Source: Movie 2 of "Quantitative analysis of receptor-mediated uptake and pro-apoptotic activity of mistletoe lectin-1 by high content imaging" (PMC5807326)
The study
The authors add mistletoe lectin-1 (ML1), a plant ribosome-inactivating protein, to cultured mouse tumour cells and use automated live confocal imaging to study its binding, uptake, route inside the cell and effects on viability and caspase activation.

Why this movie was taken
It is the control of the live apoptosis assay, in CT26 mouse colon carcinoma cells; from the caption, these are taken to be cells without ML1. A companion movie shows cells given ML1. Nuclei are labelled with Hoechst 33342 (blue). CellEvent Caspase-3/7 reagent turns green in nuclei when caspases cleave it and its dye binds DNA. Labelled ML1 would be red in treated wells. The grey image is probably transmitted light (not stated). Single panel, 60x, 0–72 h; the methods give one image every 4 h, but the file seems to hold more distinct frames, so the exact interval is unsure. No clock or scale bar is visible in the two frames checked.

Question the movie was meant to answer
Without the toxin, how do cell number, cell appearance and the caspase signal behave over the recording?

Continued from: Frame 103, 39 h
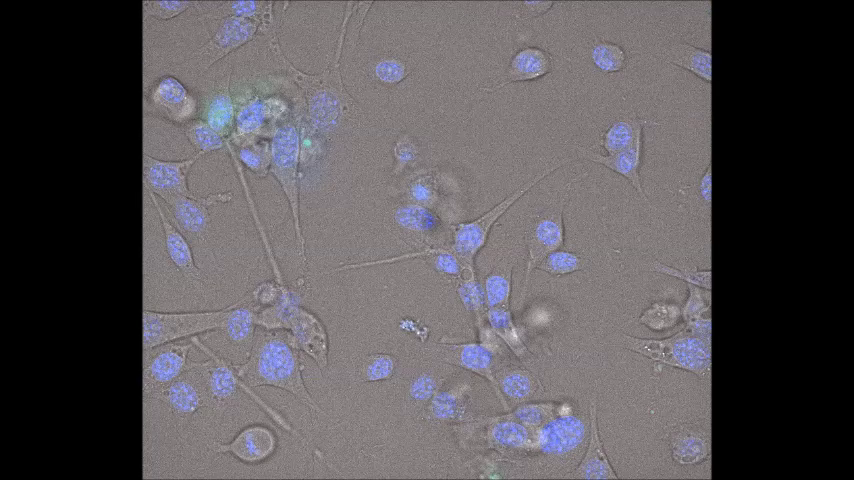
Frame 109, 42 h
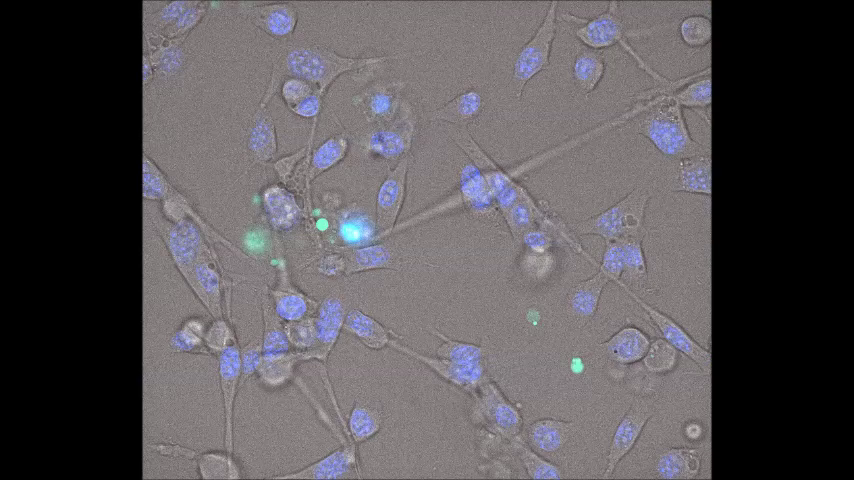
Another untreated CT26 cell is probably dying with caspase-3/7 active while its neighbours survive. A rounded body beside two intact, reporter-negative nuclei combines a compact, intense Hoechst mass with strong caspase-reporter signal. This overlap fits condensed apoptotic DNA better than the loose fragments seen earlier, though its blurred halo suggests a cell lifting off the substrate. Nearby spheres are probably its apoptotic bodies or older debris; the isolated positive clusters to the right have no visible parent cell.

Background loss may also take other routes: a coarse, mottled round cell near the spheres stays reporter-negative, and several pale round bodies lack clear Hoechst.

The survivors remain spread and linked by long, straight processes, presumably under tension. Nuclear number is similar, and closely paired nuclei could be recent daughters, but no mitotic figure is visible and the metaphase cell cannot be traced. One negative nucleus at the upper left is pressed aside by a round body with faint Hoechst, making engulfment possible, though overlap could look the same.

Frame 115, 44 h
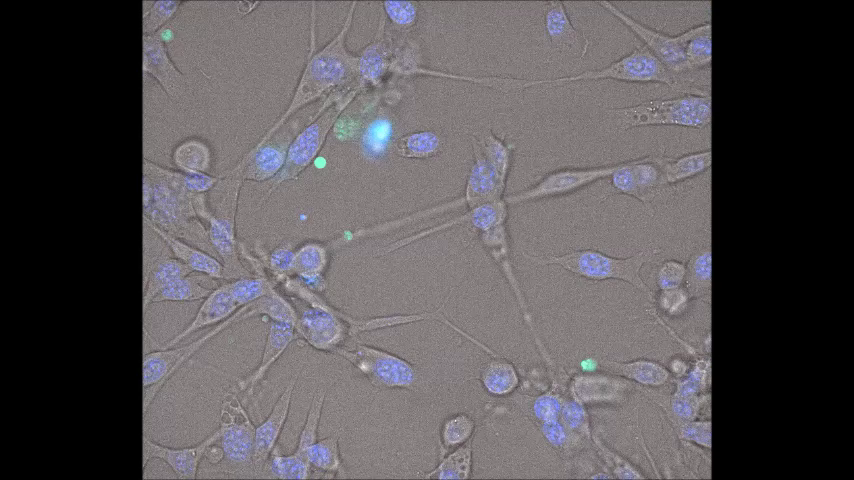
The untreated CT26 cells are regrouping, with most nuclei intact and their number similar or slightly higher. On the left, several cells converge on a crowded hub with long processes radiating from it and rounded cells resting against it, probably held by cell contacts and tension. Three nuclei packed together at the lower right could be recent daughters or a multinucleate cell; no mitotic figure is visible.

Death remains sporadic. A blurred body with overlapping Hoechst and caspase-reporter signal now looks two-lobed. If it is the 42 h cell, it has moved and its condensed DNA may be breaking up. Nearby, faint reporter haze fills the cytoplasm around one or two intact nuclei, perhaps early caspase-3/7 activity, though out-of-focus apoptotic material is a strong alternative.

A reporter-positive cluster at the lower right has barely moved while nearby cells changed, so it is probably stuck debris. A small free Hoechst-positive, reporter-negative particle may be a DNA fragment.

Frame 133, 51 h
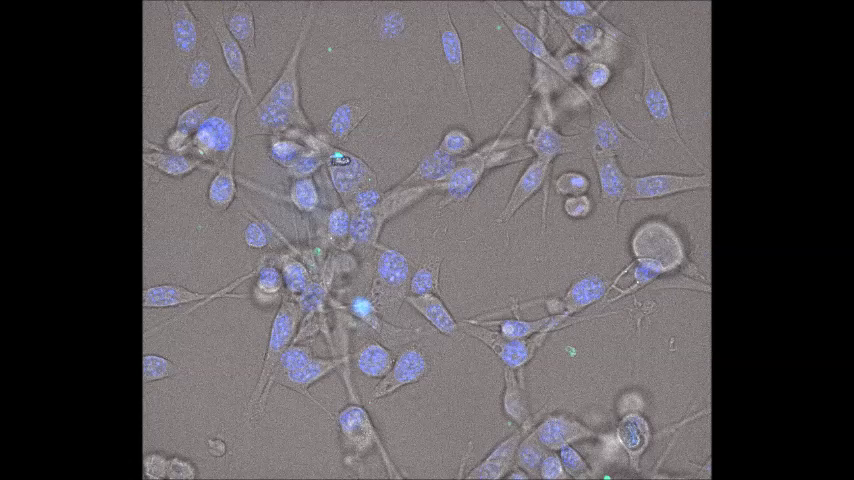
The untreated CT26 population is becoming more crowded, with a modestly higher nuclear count, mostly around a left-hand hub. That hub first appears as a compact, partly out-of-focus pile, then becomes a broader network of cells joined by long processes, probably reflecting a changing balance between cell contacts, traction and spreading. Division probably contributes to the rise: right of centre, two rounded, touching cells each hold a small, dense Hoechst mass, consistent with late telophase daughters, although separation was not seen and two shrinking cells remain possible.

Death stays sporadic. A blurred hub body combines Hoechst and caspase-reporter signal at 49 h, and a similar one lies lower at 51 h, probably a dying cell above the layer, while adjacent nuclei stay negative. The lower-right reporter-positive cluster barely moves, then becomes dimmer and ragged, strengthening its reading as stuck, disintegrating debris. A very large, pale sphere abuts a negative nucleus; it may be a giant vacuole or a swollen dead cell.

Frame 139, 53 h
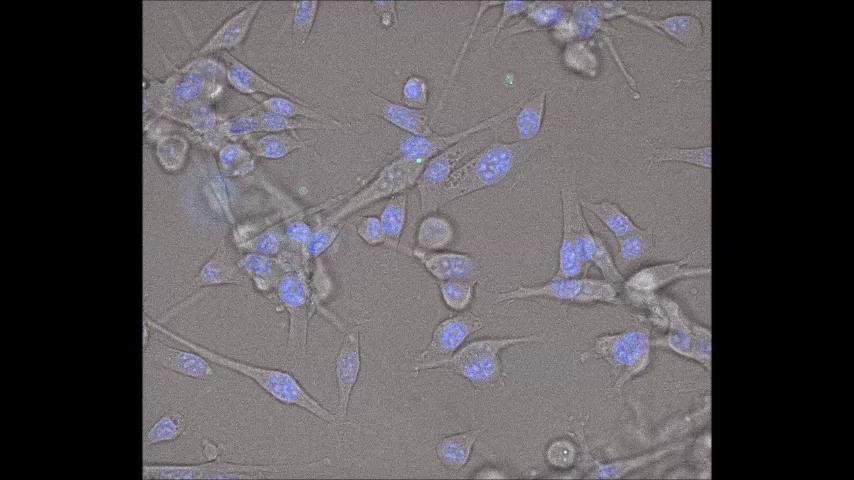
The untreated CT26 cells redistribute again instead of crowding further: nuclear number is lower than at 51 h and back near the earlier level, so that note's modest rise was probably local clustering rather than growth. The broad left-hand network has given way to two compact hubs, with elongated cells extending from the upper one, probably reflecting traction competing with cell-cell attachment. Almost no cells can be matched, as expected if they crawl several nuclear lengths between images. Close nuclear pairs remain, and the fate of the possible telophase daughters is unknown. One smooth, clear, rounded cell right of the lower hub holds only a faint streak of Hoechst; it could be in mitosis with its chromosomes out of focus, or a dead swollen cell.

No nucleus shows convincing caspase-3/7 activation. The strongly positive hub body is gone, and only small spheres and a ragged patch remain, probably old debris.

One well-spread central spindle cell has a nucleus with visible internal structure but little Hoechst, so weak staining alone does not indicate death. Nearby, numerous small vesicles fill cytoplasm between two intact, reporter-negative nuclei, probably endolysosomes or lipid droplets.

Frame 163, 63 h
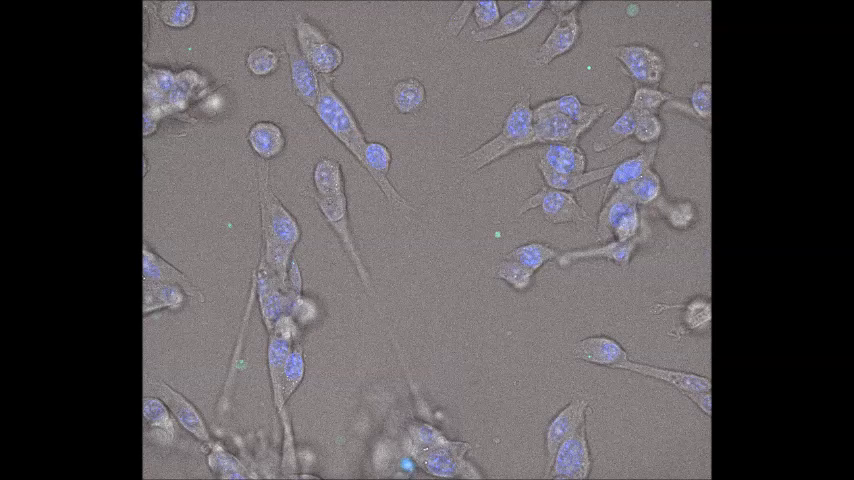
The untreated CT26 cells first pull together into cords and piles, which then give way to scattered cells and shorter chains. By 57–58 h, taut multicellular bridges join a crowded hub to neighbouring groups, probably because actomyosin traction aligns cells along their contacts. By 61 h that network is gone and open substrate separates the groups. A small reporter-positive speck on the open substrate stays in exactly the same place from 58 to 63 h, so the field has not moved: bridges snapped or cells crawled apart. Nuclear number fluctuates without clear net growth, and no mitotic figure is visible.

Caspase-reporter haze appears over the pile at 57–58 h and over another out-of-focus mass at 58 h, suggesting that dying cells or fragments collect in piles. At 63 h, one compact body intense for both Hoechst and reporter, probably a condensed apoptotic nucleus, lies beside intact, negative nuclei. Three isolated round cells keep uncondensed, reporter-negative nuclei, so they are probably weakly spread rather than dying or in mitosis.

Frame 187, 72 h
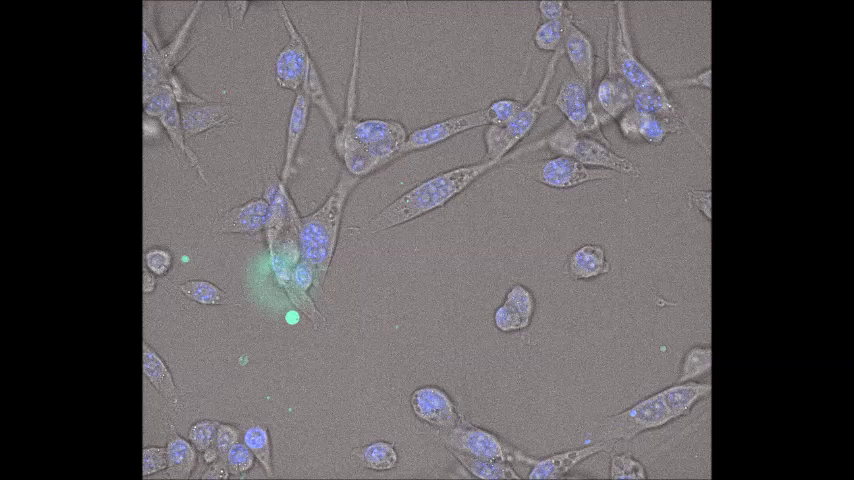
The untreated CT26 population ends viable, motile and reconnected: the scattered 63 h cells gather into crowded groups, then into a taut network spanning the upper half, probably through actomyosin traction and cell-cell adhesion. A reporter-positive speck at the lower left stays fixed throughout, so the field has not moved and cell migration explains the rearrangement. A vacuolated spindle cell can be followed from 66 to 72 h with a reporter-negative nucleus, firmer evidence that vacuolation is compatible with survival.

Death remains local. A large, pale body without clear Hoechst sits in the left-hand cluster by 70 h; reporter haze surrounds that cluster at 72 h, with a bright sphere beside it. This is probably apoptotic material above the layer, though the two small nuclei beneath could be activating caspase-3/7.

Nuclear number is roughly double the start, without a clear mitotic figure now. Hoechst staining has faded to less than half its starting level while the nuclei stay intact, so faint nuclei here reflect dye loss or dilution, not death. Thus, without toxin, modest net growth and sporadic apoptosis coexist, with no population-wide caspase response.

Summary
CT26 cells grip the substrate, crawl by adhesion and actomyosin traction, divide, and occasionally die. Through 21 h, sparse cells spread and migrated, one completed mitosis (separated chromatin at 7 h, spread interphase daughters by 16 h), a second pale rounded cell probably divided too, and a floating cell probably settled. Later mitotic figures (26 and 39 h), a telophase (37 h) and a likely daughter pair (51 h) show that cycling continued. From 23 h cells move several times farther between images, in this movie and its companion alike, while fixed landmarks stay put. The imaging interval therefore probably lengthened, labels before then overstate elapsed time, and most fates and rates are uncertain.

The caspase reporter marked individual deaths. Compact nuclei at 7–21 h carried more signal than intense Hoechst alone explains, then the one that stayed in view lost it without fragmenting. Apoptotic-like bodies appeared from 26–30 h. At 42 h, condensed DNA overlapped reporter signal while adjacent nuclei stayed negative. Because cleaved dye stays on DNA, many spheres probably record past deaths.

From about 30 h, cells formed chains, hubs and cords that repeatedly assembled and dispersed, probably as traction competed with cell-cell adhesion. At 72 h, spread cells spanned the upper half as a network, with local reporter haze over one cluster.

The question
The movie answers in large part. Nuclei rise from about 26 (0 h) to 45–50 (37–42 h), mostly between 26 and 39 h, then fluctuate between about 40 and 57 without a clear trend. The field thus roughly doubles; cells arriving or leaving contribute by an unknown amount. Most cells remain attached, become elongated and connected, and keep intact nuclei. Caspase signal stays sporadic: none clear at 0 h, most at 30 h (under 1% of the field), one probable apoptotic cell at 42 h, and debris plus haze at 72 h. In the last fifth of the recording the signal covers at most about 0.2% of the field, against 2–3% in the companion toxin movie, where many cells become strongly positive late. The movie cannot give division or death rates, because of uneven intervals, drifting debris and floating cells. The absence of ML1 is inferred from the caption.

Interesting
Growth seems slow. CT26 is generally regarded as fast-growing, yet this field only doubles and then levels off although substrate stays open. Hoechst can slow proliferation even at tens of nanomolar in other cells [PMC11468280]; repeated illumination or detachment could add to this. Confidence is moderate for low net growth, low for its cause. Compare unstained, unilluminated and imaged wells by whole-well counts and EdU incorporation.

Hoechst fades by more than half in intact nuclei. It also fades in the companion, by somewhat less, so bleaching or dye loss probably contributes, with dilution by division a possible addition here. Confidence is high for fading, low for its cause. Compare imaged with unimaged stained wells at the end.

Vacuolated cells survive. Large compartments flank intact, reporter-negative nuclei (16 h), and one such cell was followed from 66 to 72 h. These may be swollen macropinosomes or endosomes; the body pressing a nucleus aside at 42 h could instead be engulfed. Confidence is high for survival over that interval, low for identity. Test with fluid-phase dextran, LAMP1 labelling and mixed-colour cells imaged in z.

Cords assemble and disperse (30, 42 and 72 h). Tension along contacts may organise cells and gather dying ones in piles. Confidence is moderate for tension, low for death gathering. Test with laser cutting, blebbistatin and adhesion blockade, while tracking deaths in z-stacks.

